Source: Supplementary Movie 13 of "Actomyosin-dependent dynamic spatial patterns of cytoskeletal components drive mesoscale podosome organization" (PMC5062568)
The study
The authors film podosomes, small adhesive structures with a core of actin filaments surrounded by adaptor proteins such as vinculin, in human dendritic cells grown from blood monocytes. Podosomes sit in clusters on the underside of the cell. The authors use image correlation (twSTICS) to map local movement of fluorescent proteins.

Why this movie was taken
To measure two proteins in the same cell. An untreated cell on glass carries LifeAct-RFP (labels actin filaments) and vinculin-GFP. Four panels, left to right: LifeAct vector map, LifeAct fluorescence, vinculin vector map, vinculin fluorescence; both fluorescence channels are grey. Arrows give direction; their size and colour give speed (blue 0 to dark red 0.30 µm/min; white arrows are not explained). Maps lie on images with the static signal filtered out. Confocal, one frame per 15 s; fluorescence is a 10-frame moving average and each map uses 10 frames. Clock 0 to 22 min. Scale bar 10 µm.

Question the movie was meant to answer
How do the movements of actin and vinculin within a podosome cluster compare in direction over time?

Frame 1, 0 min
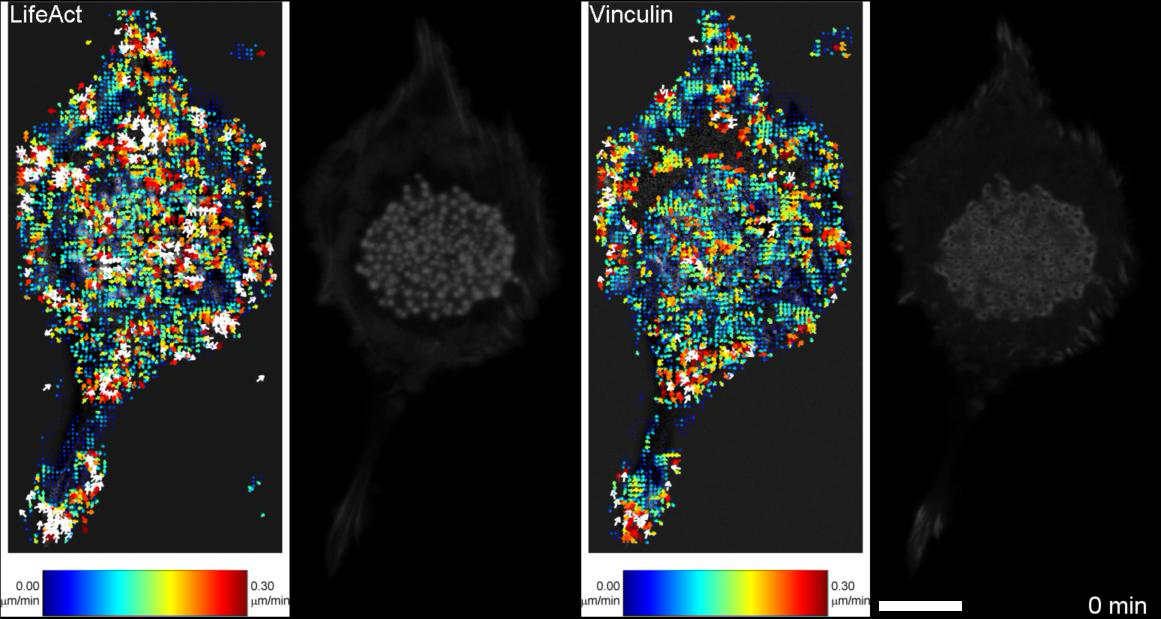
This dendritic cell is gripping the glass with one compact podosome cluster. LifeAct marks well over a hundred actin cores, and vinculin forms a honeycomb of rings around them, clearest at the cluster's rim. In such cells, Arp2/3-driven polymerization is known to build each core and push on the membrane. Vinculin binds the ventral filaments that run from core to membrane, whereas myosin IIA lies mainly on higher, dorsal filaments that link neighbouring podosomes (PMC6858452). Vinculin also binds talin, so it can couple pulling on filaments to integrins; whether the two proteins actually move together is what the paired maps test.

The cluster is assembled and sits centrally, about 18 µm across. Outside it, actin bundles follow the cell margin, and short vinculin streaks at the edge, apex and tip of the long tail are probably focal-adhesion-like contacts, so this cell holds two kinds of adhesion at once.

Despite this orderly layout, both proteins are already moving. Within the cluster most vectors are slow to moderate, with faster LifeAct patches toward the side away from the tail and fewer fast vinculin vectors. Directions vary locally, with no single flow across the cluster. Because each map pools ten frames (about 2.5 min), it reports net local drift; one map cannot show whether the directions match or persist.

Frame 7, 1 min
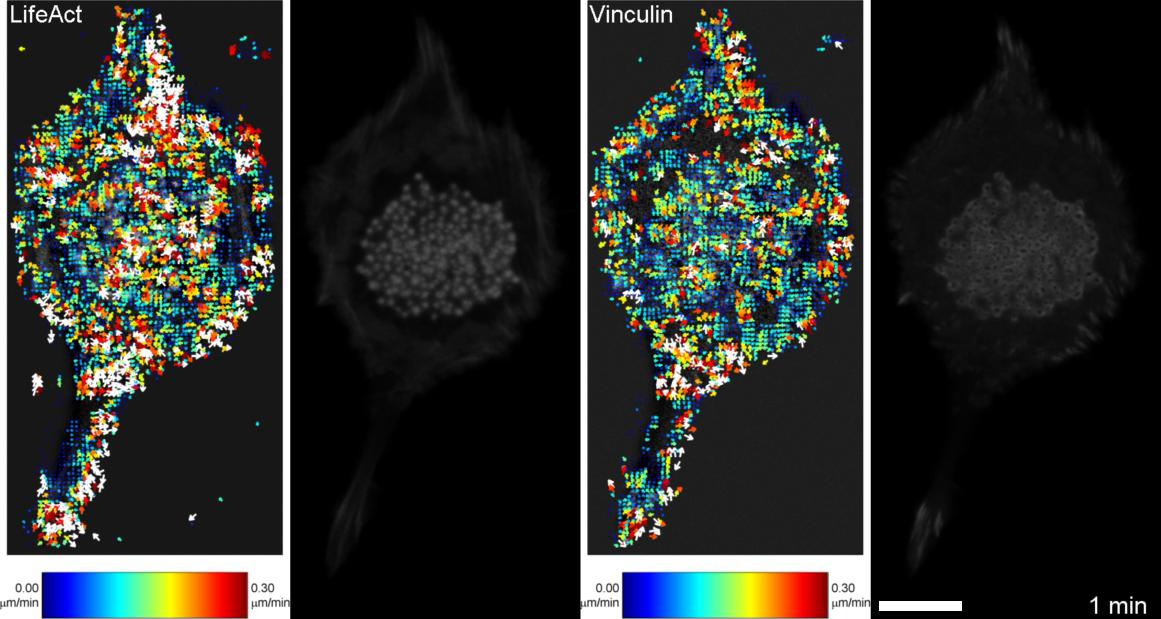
The podosome cluster holds its place while its actin and vinculin keep shifting locally. Its area stays near 233 µm² and the scalloped vinculin rim stays recognisable. The core-and-ring pattern creeps by less than 0.1 µm, slightly toward the apex, so the much faster arrows probably report actin and vinculin redistributing among podosomes more than podosomes travelling.

The fast LifeAct patches do not stay put. Those at the tail-side shoulder of the cell weaken, while others build up at the base of the apex and where the tail joins the body. At that junction the cell sheet spreads outward by about 0.8 µm and gains LifeAct signal, so actin is filling the tail base; part of the fast movement of both proteins there is probably this spreading.

Vinculin in the cluster still has fewer fast vectors than LifeAct, perhaps because integrin-linked binding restrains it. Even so, core and ring patterns shift within 45° of each other at about two thirds of cluster sites, against about 40% when sites are shuffled, which keeps the common creep toward the apex. Neighbouring actin and vinculin therefore tend to move the same way.

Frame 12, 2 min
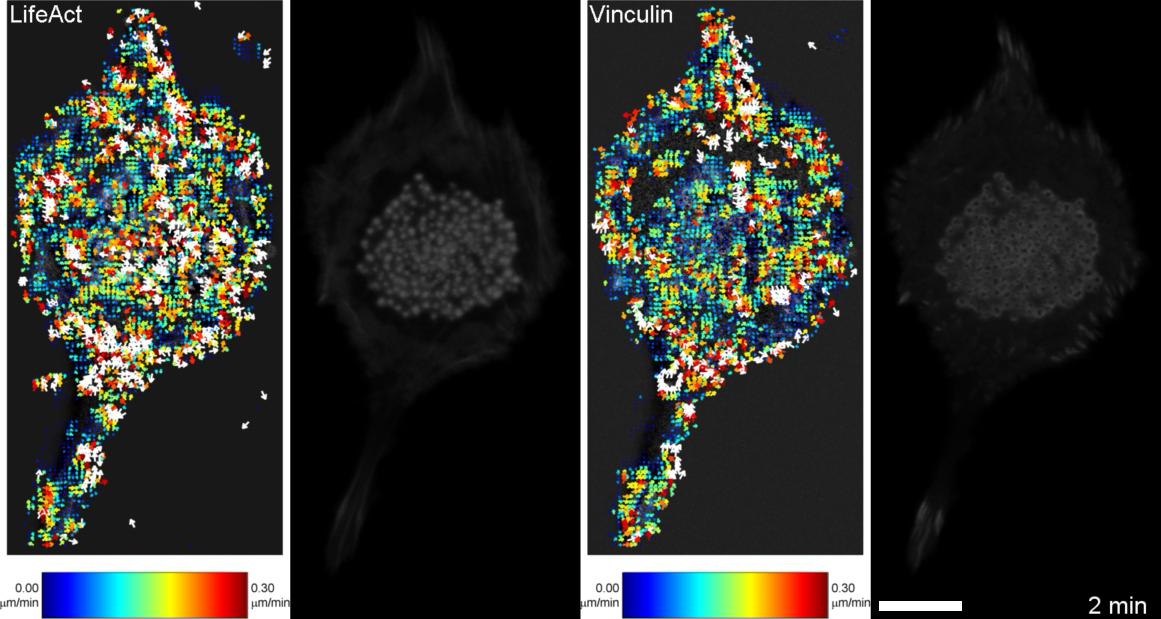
The podosome cluster stays anchored while actin movement inside it is redistributed. Its outline and most LifeAct cores are unchanged, yet fast LifeAct vectors become denser in the half of the cluster away from the tail side and reach past its rim, while the burst at the base of the apex shrinks. Neighbouring podosomes therefore seem to be active in local groups, perhaps through uneven polymerization or myosin tension along the filaments linking them.

Vinculin does not copy this speed pattern exactly. Much of its honeycomb stays slow, with small fast patches appearing near the cluster's apical and lower rims. Those two patches appear only late, so they may be brief. In direction the two are closer: core and ring patterns shift within 45° of each other at 59% of cluster sites, against 28% for shuffled sites. Coupling thus looks partial in speed but real in direction.

At the tail base, both proteins stay fast as LifeAct signal keeps rising there, so not every fast region is fleeting. Successive maps share frames, however, which makes some of this persistence automatic.

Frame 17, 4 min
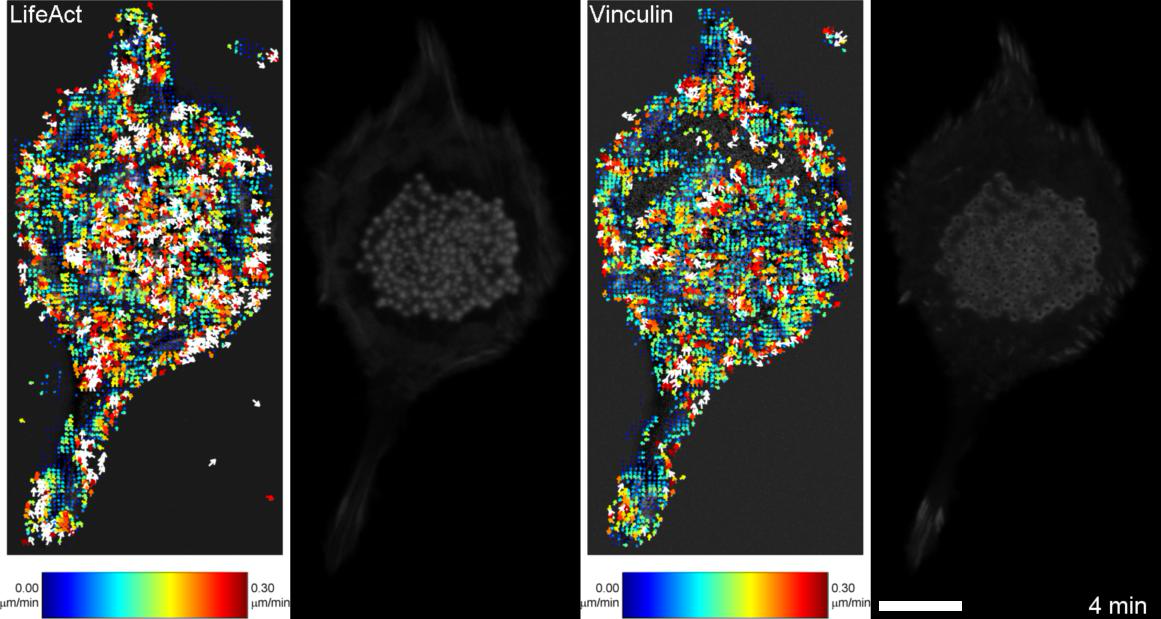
The podosome cluster keeps its place and its full area, about 245 µm², while actin stays agitated within it. Fast LifeAct vectors now run through much of its middle as well as the half away from the tail side, with mixed directions. This favours podosomes oscillating and tugging on linked neighbours over transport across the cluster. Small gaps without cores or rings widen just inside the apical, tail-side shoulder, a first sign that podosomes are thinning out there.

Vinculin again matches LifeAct's speed only in places. Its fast patches at the apical and lower rims change without lasting. At the tail-side flank of the cluster, where LifeAct was already fast, vinculin also becomes fast midway, then partly subsides. Local tension on core-to-ring filaments may have engaged both proteins there; across the cluster their patterns shift within 45° at 56% of sites, about twice chance.

At the tail base, both fast patches shrink, vinculin's more clearly, so that joint activity is less sustained than it seemed. Along the lower cell margin, LifeAct speeds up strongly beside an actin bundle and vinculin speeds up less, so coupling there is partial.

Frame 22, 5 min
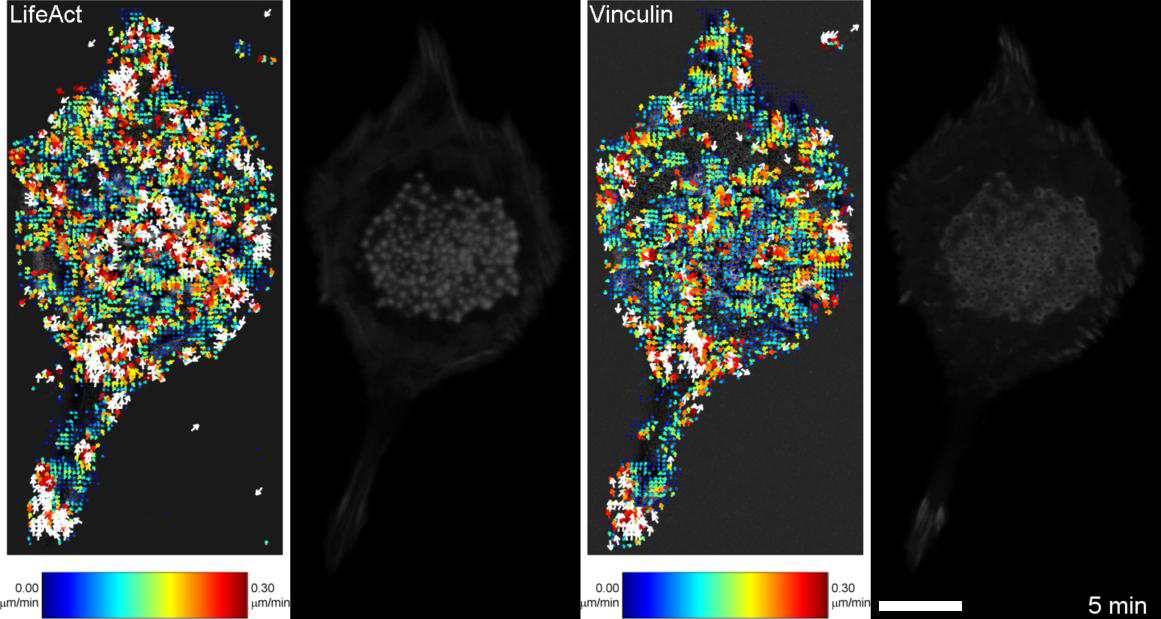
The cell's fastest movements shift from the podosome cluster toward its tail, while the cluster begins to lose podosomes at its edges. The core jutting from the far, lower rim and the outermost tail-side core disappear, gaps widen under the apical, tail-side shoulder, and the area falls from about 245 to 235 µm². Vinculin rings go with their cores, so whole podosomes are probably dissolving there while the rest hold.

Within the cluster, fast LifeAct vectors thin out in the lower part and remain mainly around the middle, and the fast vinculin patch at the tail-side flank breaks up. Core and ring patterns still shift within 45° of each other at 61% of sites, against 27% by chance.

At the tail base, LifeAct and then vinculin build up dense fast patches again, so the decline noted at 4 min was a lull. Both also speed up at the tail tip, where the vinculin streaks have brightened. Myosin tension along the tail's actin bundles could load and enlarge these contacts, but the tail does not shorten. Weak signal may add false vectors here, as arrows outside the cell show.

LifeAct's burst along the lower margin fades.

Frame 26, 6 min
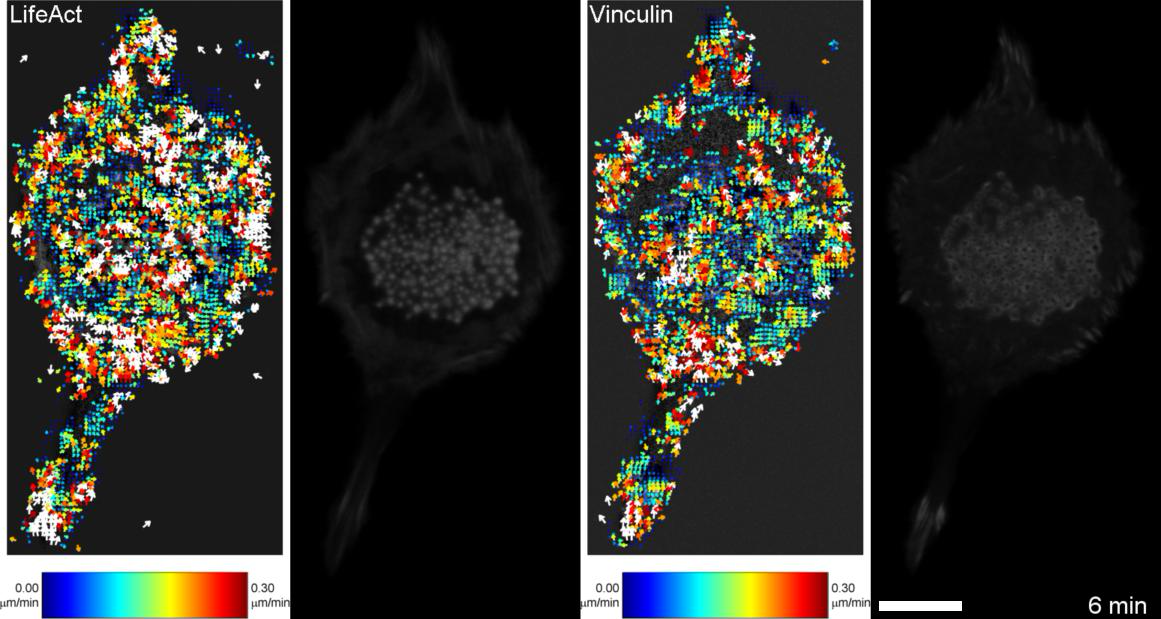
The cluster's apical, tail-side shoulder goes on thinning, although the rest of its adhesions hold. Cores inside that shoulder dim and spread apart, leaving a thin arc of podosomes at the rim, and vinculin loosens there with them. Net disassembly of these podosomes explains this better than movement alone, since few of the cores are seen to travel.

Elsewhere actin activity shifts. The band of fast LifeAct vectors across the middle of the cluster fragments, and a new patch builds from its apical rim toward the apex. Another grows at the upper cell margin farthest from the tail, where the edge advances by roughly half a micrometre; protrusion there is therefore part of that movement.

Vinculin speeds up again at the tail-side flank of the cluster, with fast LifeAct mainly beside and inward of it. That flank lies within the side that is losing actin, so rings coming apart may contribute to the fast vectors. Core and ring patterns still shift within 45° at 59% of sites, about twice chance.

At the tail base both stay fast, LifeAct spreading farther along the lower margin. At the tip, vinculin's fast patch thins although its streaks remain.

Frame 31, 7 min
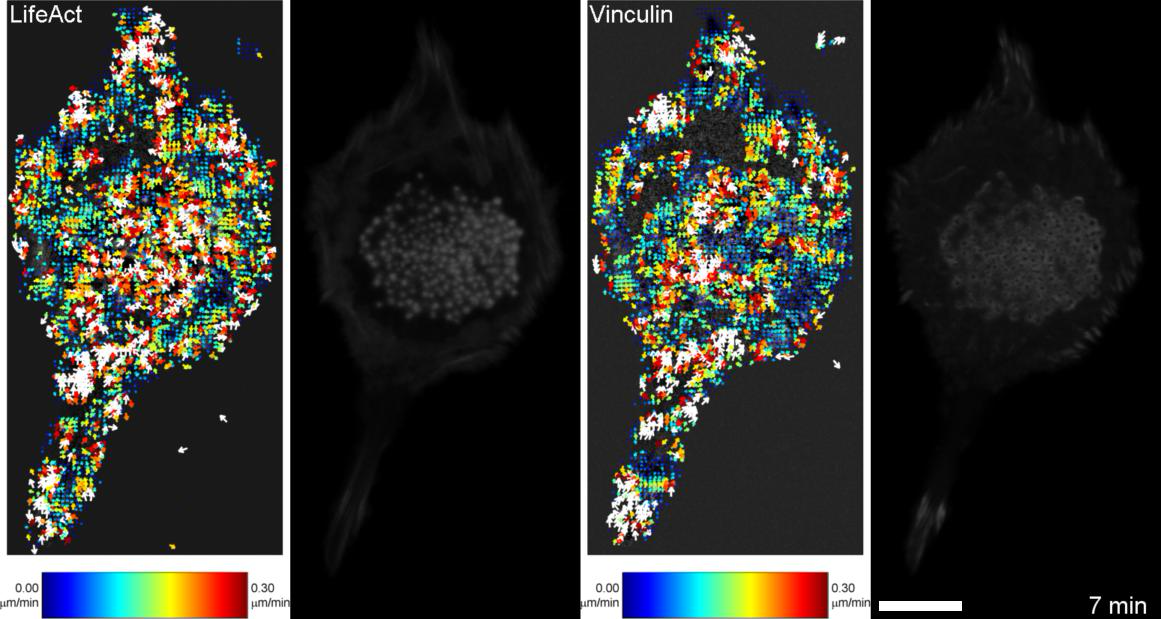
The podosome cluster loses more of its apical, tail-side shoulder while vinculin joins more of the movement inside it. The shoulder's area shrinks by about a third as cores there fade, with only part of the rim arc still bright. Fast vinculin vectors spread from the tail-side flank to the apical, tail-side part and the middle, while the far half remains mostly slow. Vinculin is thus fastest in the half where podosomes are dissolving, so disassembly as well as tension on surviving rings could produce these vectors. Fast LifeAct vectors lie across the middle and lower cluster, overlapping partly, and directions still agree at 59% of sites against 27% by chance.

LifeAct's patches at the apical rim and far margin break up, so they were passing bursts. At the tail-side shoulder of the cell, both proteins develop a compact fast patch outside the cluster, perhaps a shared pull on the cortex and its adhesions.

At the tail base, LifeAct concentrates at the junction while fast vinculin reaches farther down the tail. At the tip vinculin rebuilds and LifeAct thins. Many fast vectors are white arrows; in a later podosome study they mark the highest magnitudes (PMC10202956), so here they are probably off the scale.

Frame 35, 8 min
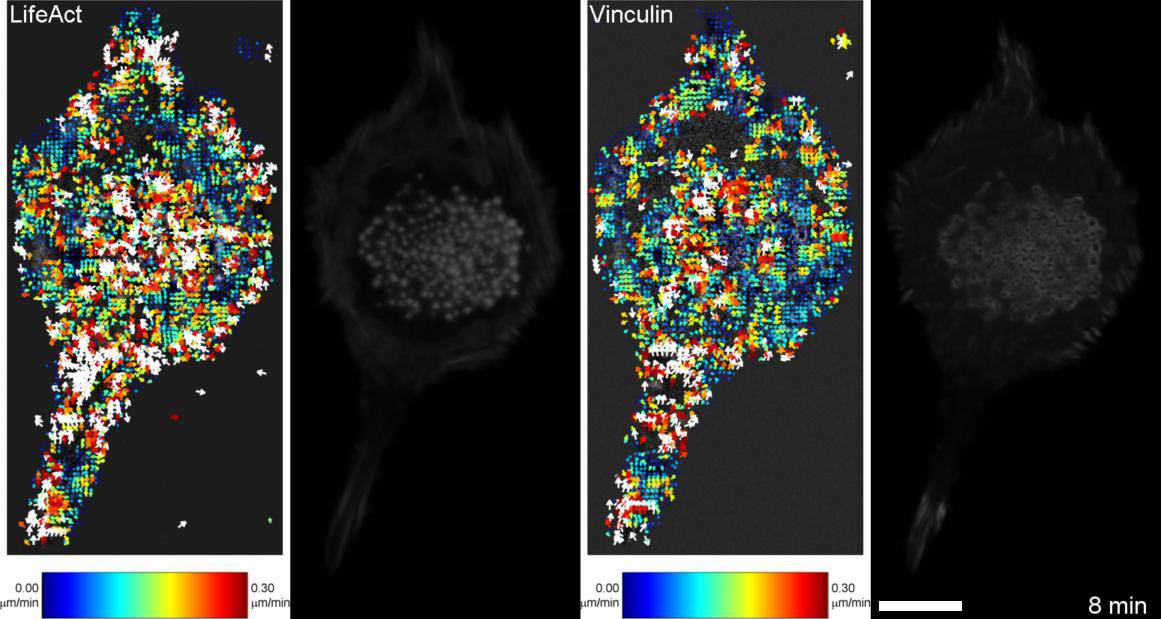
The cluster's tail side keeps dissolving: cores near the top of the shoulder and at the lower, tail-side corner fade, and their vinculin rings blur with them, while the far half stays densely packed. The cell is therefore losing podosomes on one side rather than dispersing the whole cluster.

Fast LifeAct vectors stay dense through the middle and gain toward the apical side, while the lower cluster slows. Vinculin follows in part: its fast vectors also leave the lower cluster and increase in the apical part, and they remain common along the tail side. In the far half its rings stay distinct and mostly slow even where neighbouring LifeAct is fast. Actin can turn over or shift there without dragging the rings equally fast, perhaps because integrin-bound vinculin slips relative to filaments or only part of it is engaged. Core and ring patterns nevertheless shift within 45° at 62% of sites, against 25% by chance.

At the tail-side shoulder, vinculin's fast patch fades first and LifeAct's thins but lingers. At the tail base both stay fast as actin fills it, vinculin regaining the junction. Vinculin movement thins at the tip although its streaks persist, so adhesion is not released.

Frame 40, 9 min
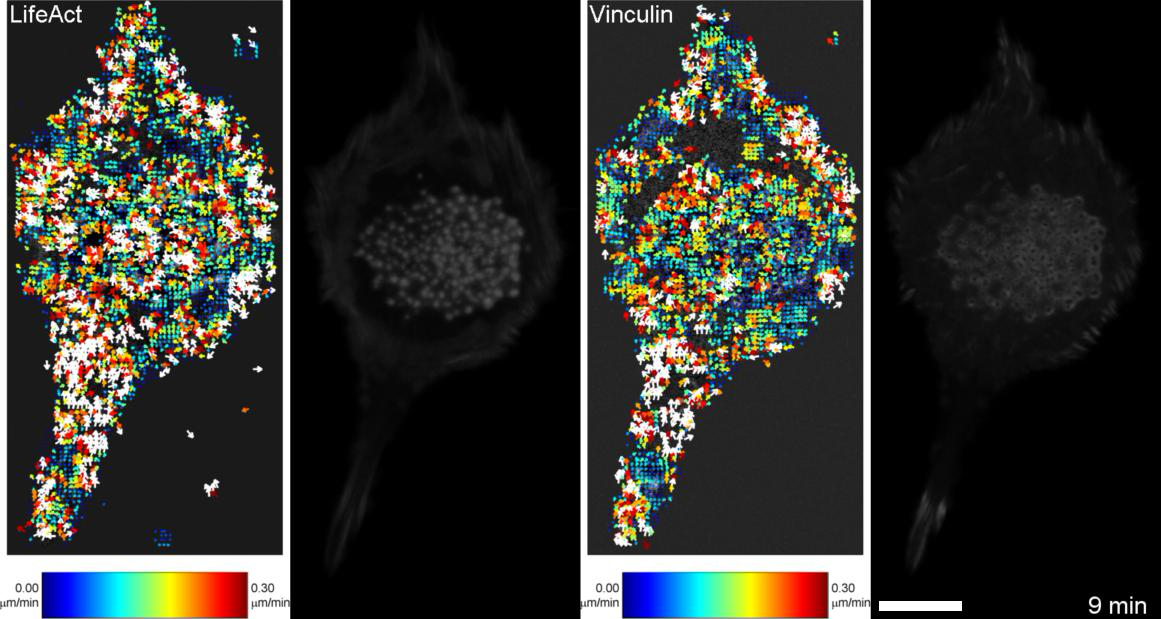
The apical, tail-side shoulder of the cluster finishes collapsing and leaves a single podosome stranded nearly 2 µm outside the new rim, with a small vinculin patch of its own. The remaining tail-side cores become sparse while the middle stays dense, so podosome loss is still one-sided.

Fast movement spreads from the cluster to the periphery. Fast LifeAct vectors gather briefly in the lower part of the cluster away from the tail, then scatter, and vinculin's fast tail-side vectors thin as the podosomes there disappear. Core and ring patterns still shift together at 59% of sites, about twice chance.

At the margin, LifeAct speeds up on the tail-side edge and along the far and lower far edges, where it lasts through successive maps. Vinculin joins along the upper far margin, but only late and in a compact patch lower down, near its peripheral streaks. Myosin tension on cortical bundles probably loads these contacts unevenly; edge fluctuation is an alternative, and the sequence does not prove that actin leads.

Both proteins stay fast at the tail base, which now carries about twice its initial LifeAct signal, while vinculin's burst at the tip rises and subsides.

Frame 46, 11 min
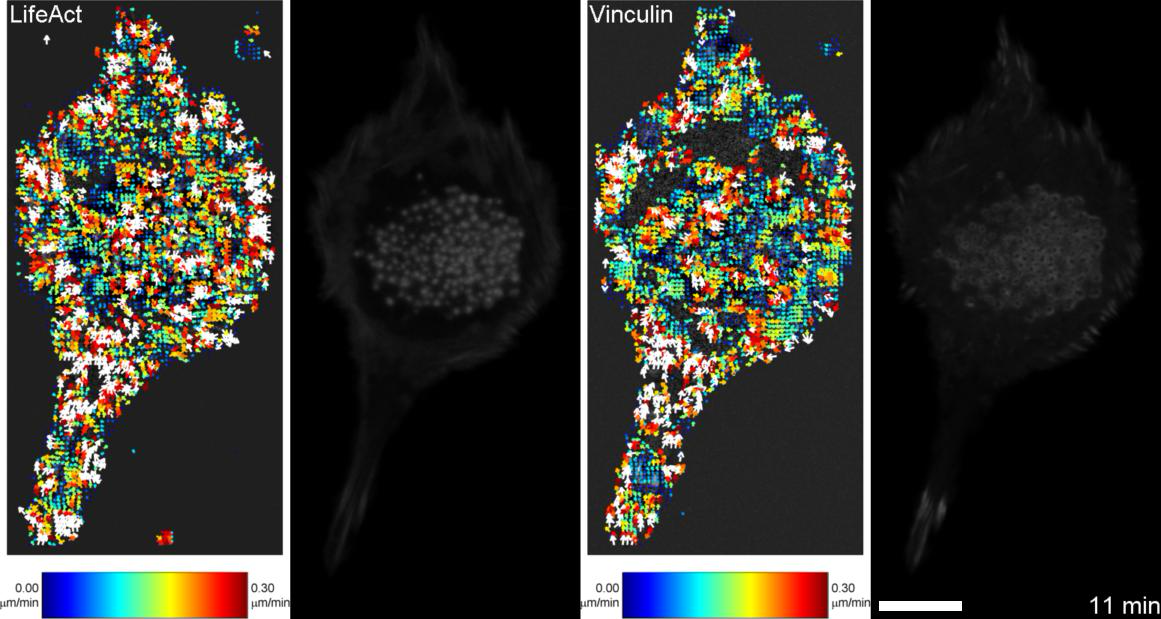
The cluster contracts to about 195–200 µm² as podosomes at its lower, tail-side corner and lower rim also dissolve, while the stranded core persists at the same spot. Actin and vinculin fall together in these places, so entire podosomes are probably being taken apart.

Within what remains, fast LifeAct vectors gather briefly across the middle, then break into small scattered groups. Vinculin first slows in much of the far half, then gains small fast patches among slow rings. Small groups of podosomes probably tighten and relax out of step, without one wave crossing the cluster; actin and vinculin share that local movement, agreeing in direction at 65% of sites against 27% by chance.

On the tail side, LifeAct and vinculin speed up along the margin, and its upper part begins to draw inward, by about 0.8 µm. At the lower far margin, vinculin's compact patch disappears before LifeAct's breaks up; LifeAct then speeds up higher on that edge.

The apex lengthens by about half a micrometre with its vinculin streaks extending. The tail base remains active in both proteins, and the tail neither shortens nor loses its tip streaks.

